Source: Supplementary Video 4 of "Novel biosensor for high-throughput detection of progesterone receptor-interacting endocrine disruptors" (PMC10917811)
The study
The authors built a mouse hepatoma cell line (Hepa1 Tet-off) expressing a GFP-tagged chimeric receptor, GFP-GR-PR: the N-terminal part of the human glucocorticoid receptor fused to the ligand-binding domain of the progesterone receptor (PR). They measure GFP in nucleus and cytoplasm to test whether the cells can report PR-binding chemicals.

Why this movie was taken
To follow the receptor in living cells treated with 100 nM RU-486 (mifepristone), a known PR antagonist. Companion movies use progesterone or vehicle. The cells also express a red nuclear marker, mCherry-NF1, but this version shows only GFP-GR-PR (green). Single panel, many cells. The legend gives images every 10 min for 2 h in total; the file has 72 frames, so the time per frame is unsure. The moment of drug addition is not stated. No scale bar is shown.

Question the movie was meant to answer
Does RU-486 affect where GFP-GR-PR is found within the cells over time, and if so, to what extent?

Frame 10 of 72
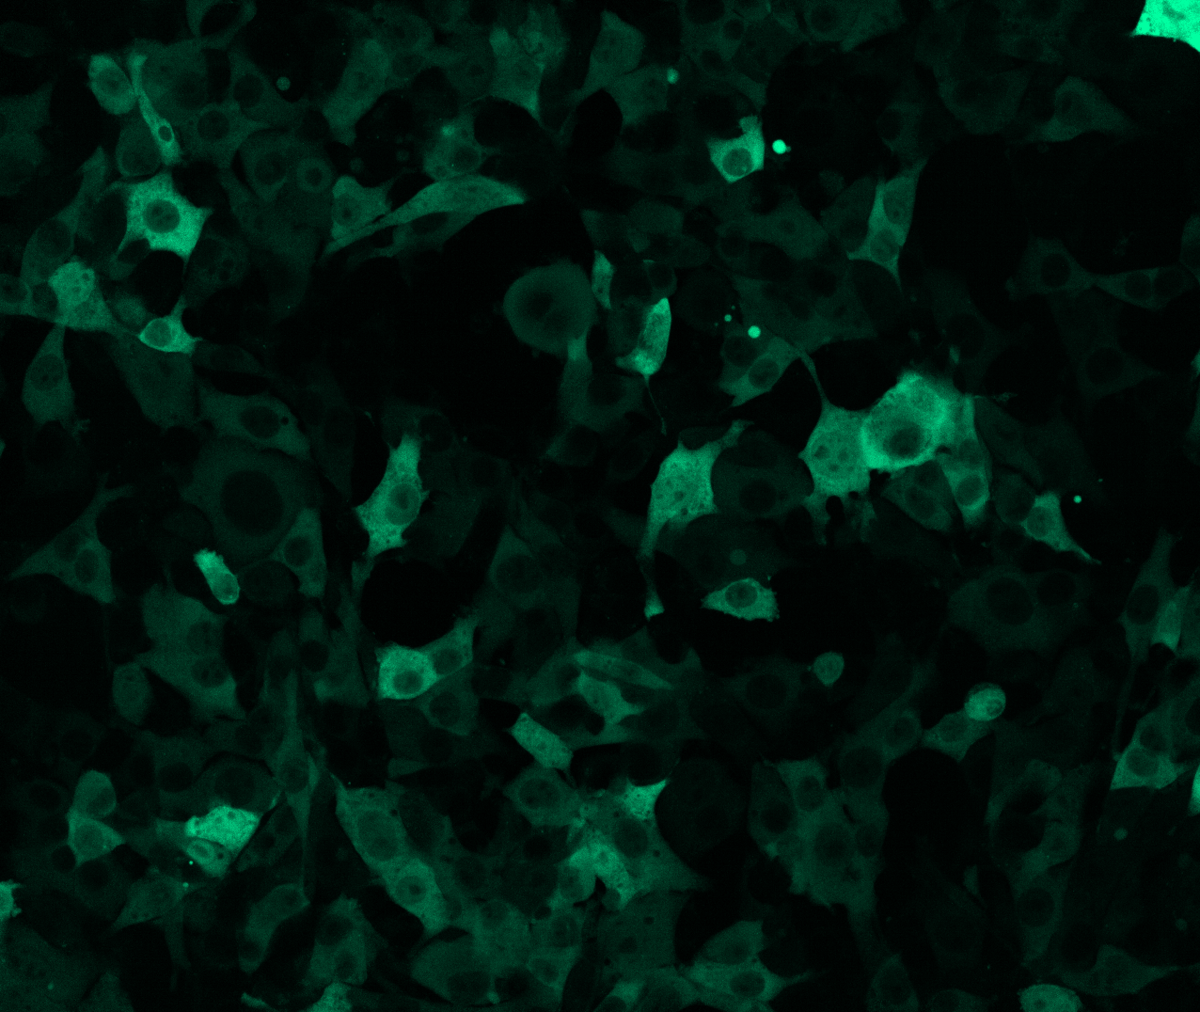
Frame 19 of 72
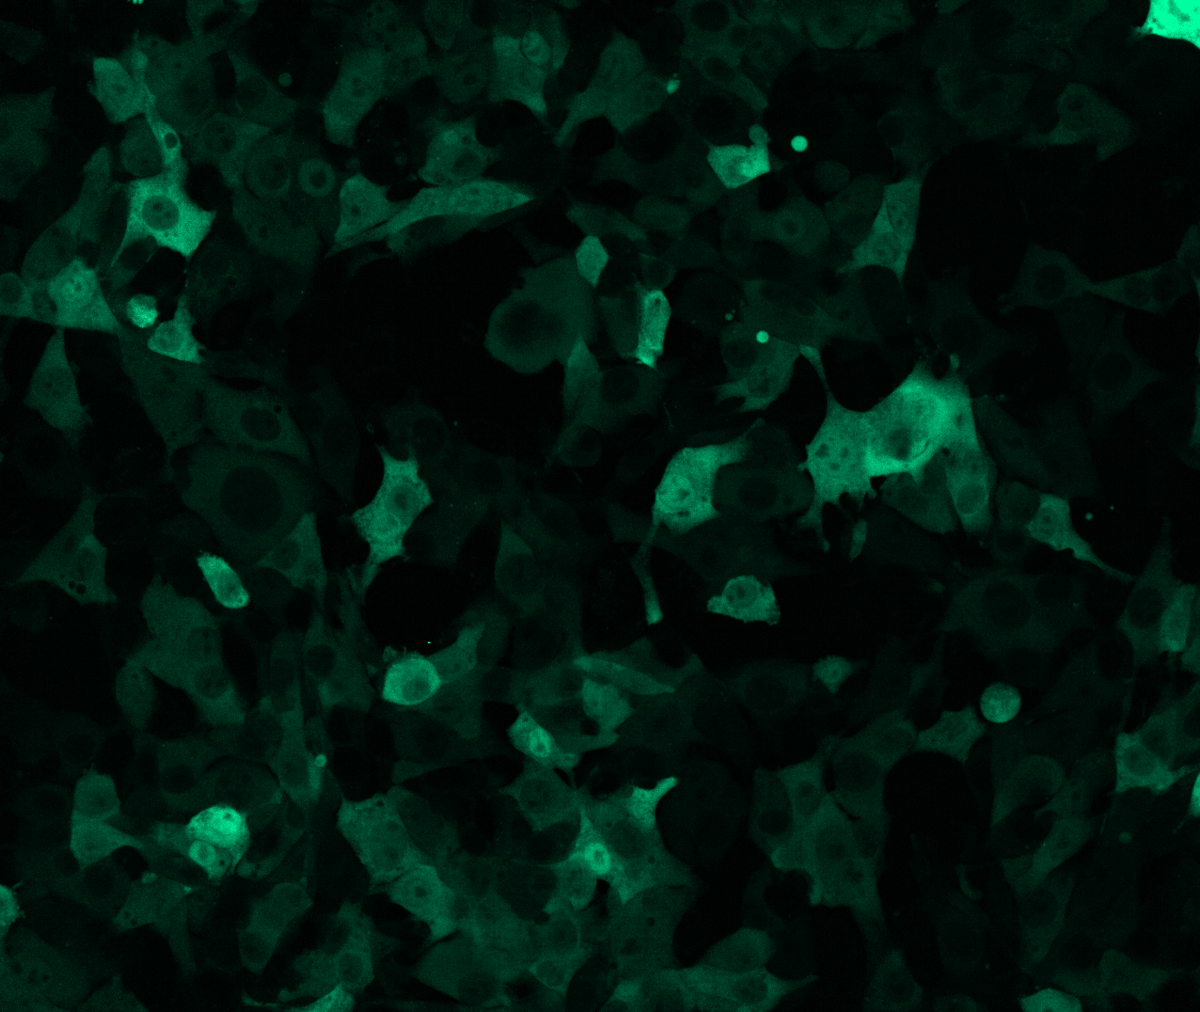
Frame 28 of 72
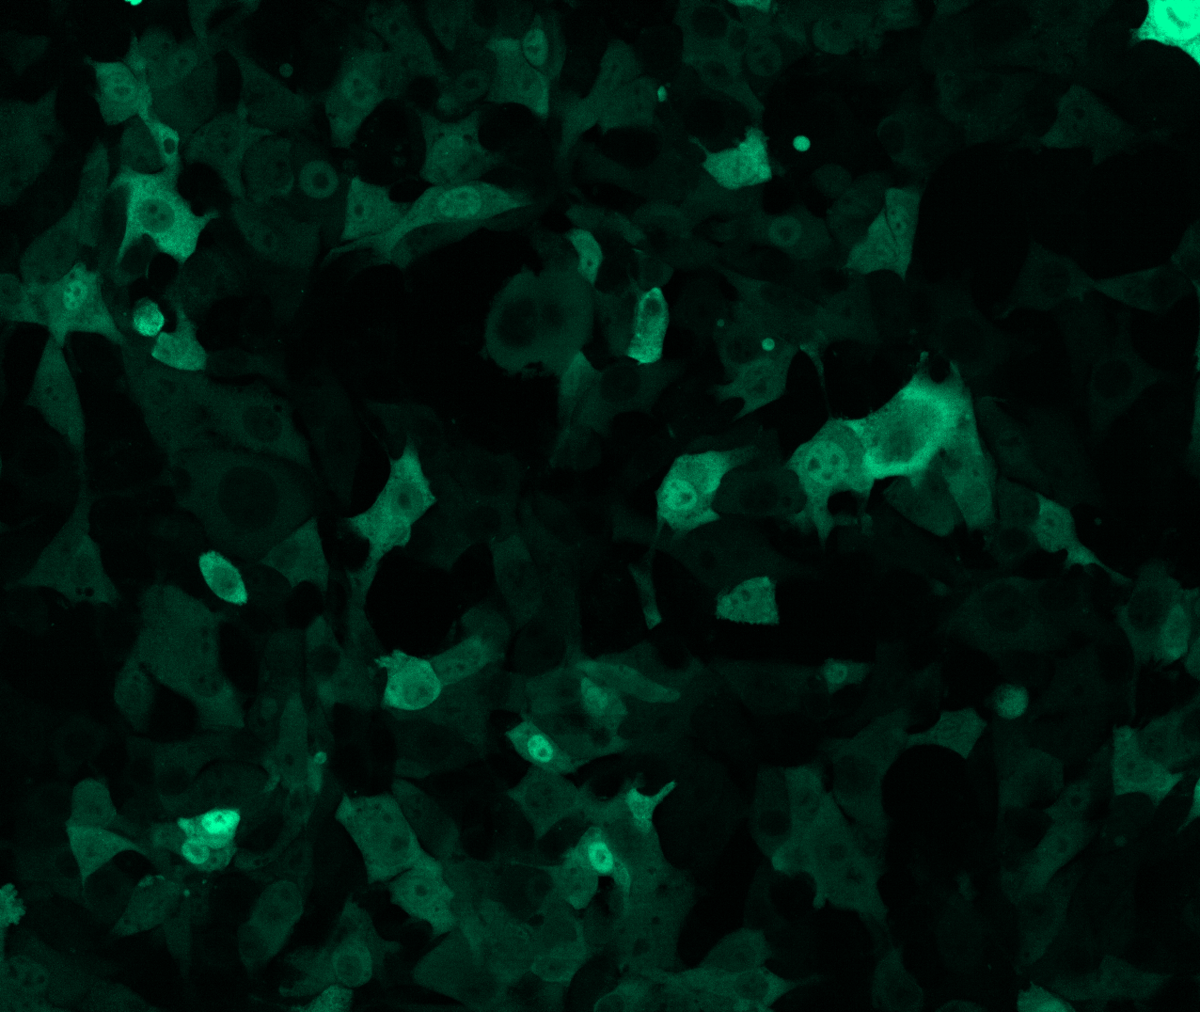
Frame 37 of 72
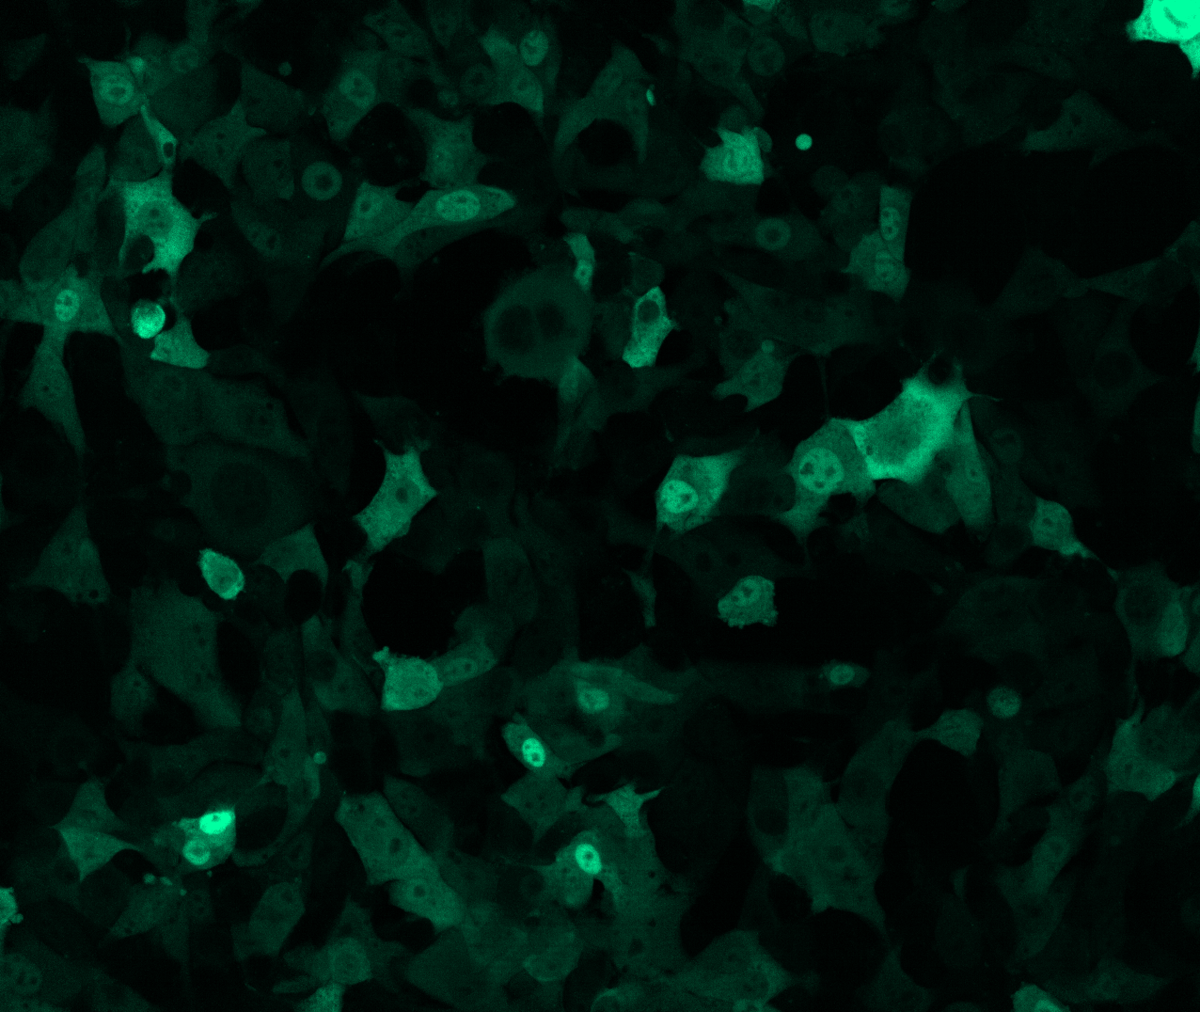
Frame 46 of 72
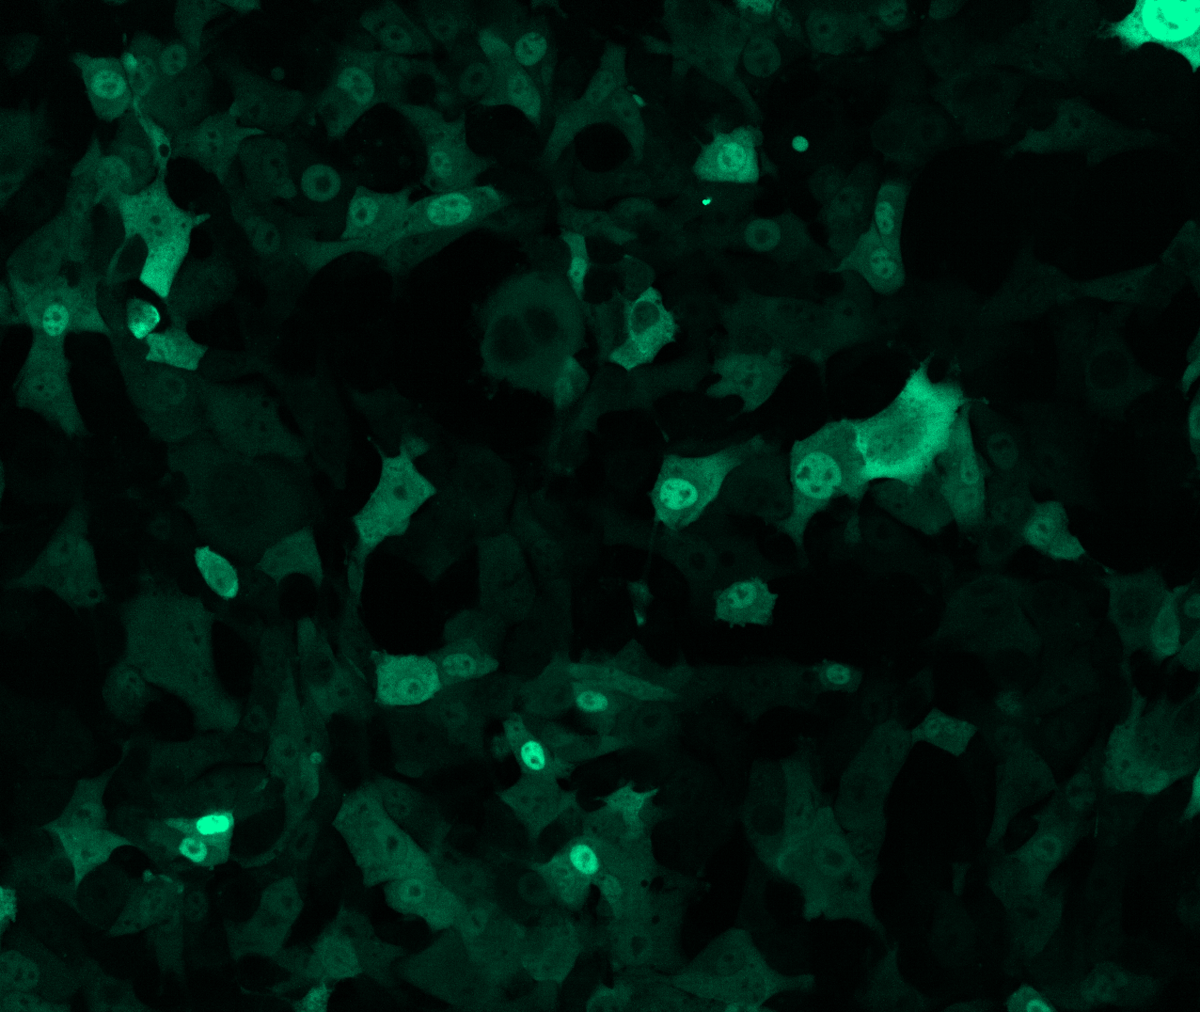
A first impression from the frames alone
Nuclear accumulation under RU-486 rises slowly and almost linearly, with no plateau. The notes' median ratio climbs from about 0.67 at frame 10 to 1.5 at frame 72 with only slight slowing, while progesterone passes that value by about frame 15. RU-486 is known to bind PR with high affinity, so 100 nM should occupy most receptor and give a saturating curve if binding were limiting. A long ramp suggests a slow step after or around binding: chaperone release, low import rate, weak retention, or slow delivery of free drug. One untested contributor is endogenous GR, which RU-486 also binds. It could compete for Hsp90 and import factors, or pair with the chimera through its GR DNA-binding region. The ramp is measured; the mechanism is a guess.

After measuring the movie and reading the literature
RU-486 moves the receptor slowly and only partly
With the antiprogestin RU-486 the progesterone-sensing protein gathers in the nucleus more slowly and less completely than with progesterone, in about three quarters of 209 cells of the single field filmed, and the rise is bending over by the end without having reached a plateau.

Not tested: there is one RU-486 field, no filmed dose series, and no import, export or retention assay, so the mechanism below is inference from curve shape.

A steroid receptor held in the cytoplasm by chaperones enters the nucleus when ligand binds. The reader saw this chimera accumulate slowly under RU-486 and read a nearly straight, plateau-free climb as a hidden slow step.

I used the matching mCherry movie for nuclear masks and followed 215 RU-486, 164 progesterone and 203 vehicle cells. The slow rise is real: median nuclear-to-cytoplasmic ratio 0.47 to 1.21 with RU-486, 0.52 to 5.05 with progesterone, near 0.5 in vehicle. It exceeds the vehicle range in 153 of 209 cells; 24 of 209 fell.

The straightness is only approximate. A line explains 98.7% of the variance, but curves fit much better and the median slope more than halves; per cell the ratio's slope falls to 0.72 of its mid value. No plateau is reached: about 173 of 211 cells are still rising in nuclear share. The shape is not special to the antagonist, because the scaled progesterone ratio is almost identical and the paper's own progesterone curve is nearly linear for 2 h.

The nuclear share, N/(N+C), does separate the drugs: time constant about 49 frames against 19, towards a lower level. Poor retention with normal entry should reach its lower level sooner; this one is later. A simple exchange model puts the difference in entry, about 3.5-fold, and weak retention or a partly responding pool fits worse. The entry ratio survives changes of background and ring.

Three results hold this back. The exit rate is loosely fixed, from half to 1.5 times that of progesterone. For RU-486 a sigmoid beats a single exponential, so simple exchange is incomplete and a slow step before entry may exist. And cell spread could lengthen a median curve. Dose-limited delivery looks unlikely from Fig 3A, but a mixing delay in one well is not excluded. The endogenous-GR idea is untested; dexamethasone moved the chimera only slightly.

The source already reports incomplete translocation with RU-486 and partial plateaus for two modulators. I found no RU-486 time curve. Antagonists giving delayed or partial nuclear entry are known for the mineralocorticoid receptor, and lower maxima for the androgen receptor. What is left is a modest kinetic reading of known behaviour, in frames, because the time base is inconsistent.

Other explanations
1) Weak retention or faster export with normal import: predicts a quicker approach to a low plateau; fits poorly with the simple model but no direct retention test exists. About 13% as the main cause.
2) Part of the receptor pool responds with P4 kinetics: worse (AIC -642). About 7%.
3) Drug delivery or mixing delay in this well: the 2 h dose curve is nearly flat at 25-100 nM (about 1.59 to 1.65), EC50 3 nM (Fig 3A); asoprisnil and ulipristal also plateau low (Fig 5A). This argues against a dose-limited step, but end points do not test rates, and one well cannot exclude a mixing delay (fitted lag 6.3, CI 3.1-8.5, against 3.4, CI 2.8-4.2; the intervals overlap). About 15%.
4) Endogenous GR competes or pairs: untested. Sister chimeras with the same GR fragment did not react to GR ligands and Dex moved this one only slightly; this bounds agonist-bound GR only. Under 5%.
5) Metric artefact: explains the near-linear, plateau-free look of N/C (P4 has the same shape). It does not explain the RU-486/P4 difference: vehicle is flat, saturated nuclei were removed, and the bright subset keeps it (99 RU-486 and 69 P4 cells; tau 63 against 19 frames).

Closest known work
Nearest: PMC10917811 (opened; source). Same cells, drug and partial end point, with dose saturation. Left as new: only the time course and its comparison with P4 in one field each.
PMC11354261 (opened by passages; review reproducing Amazit et al. 2015, original not opened). GFP-mineralocorticoid receptor: complete nuclear accumulation with aldosterone, partial with finerenone and spironolactone, figure titled 'can delay MR nuclear translocation'. Same kind; other receptor and ligands, no rate separation in the passages read.
PMC2572143 (opened by passages). GFP-AR antagonists translocate the receptor at high doses with maxima 70-80% of R1881. Same: lower maximum. Differs: dose end points, other receptor.
PMC3515810 (not opened; abstract only). GFP-GR/GFP-AR relocalisation assay; assay type only.
Ten searches returned no RU-486 import time course for PR or a PR-LBD chimera; they cover open papers' titles and abstracts only.

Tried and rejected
Strict straight-line rise (AIC, a check, although R2 is 0.987). Weak retention alone and a partly responding pool. Responder/non-responder split of cells (single-peaked fold changes). Saturation and background as causes. Expression level: fold by tercile 2.3, 2.6, 2.8, weak trend (r 0.15). Mitosis as a clock: automatic candidates were mostly segmentation splits, no clear division in the tiles shown, and the large two-nucleus cell was already binucleate at frame 1, so it gave no timing. Calibration to Fig 4B gave no consistent time base. First segmentation run printed and saved no results and was redone.

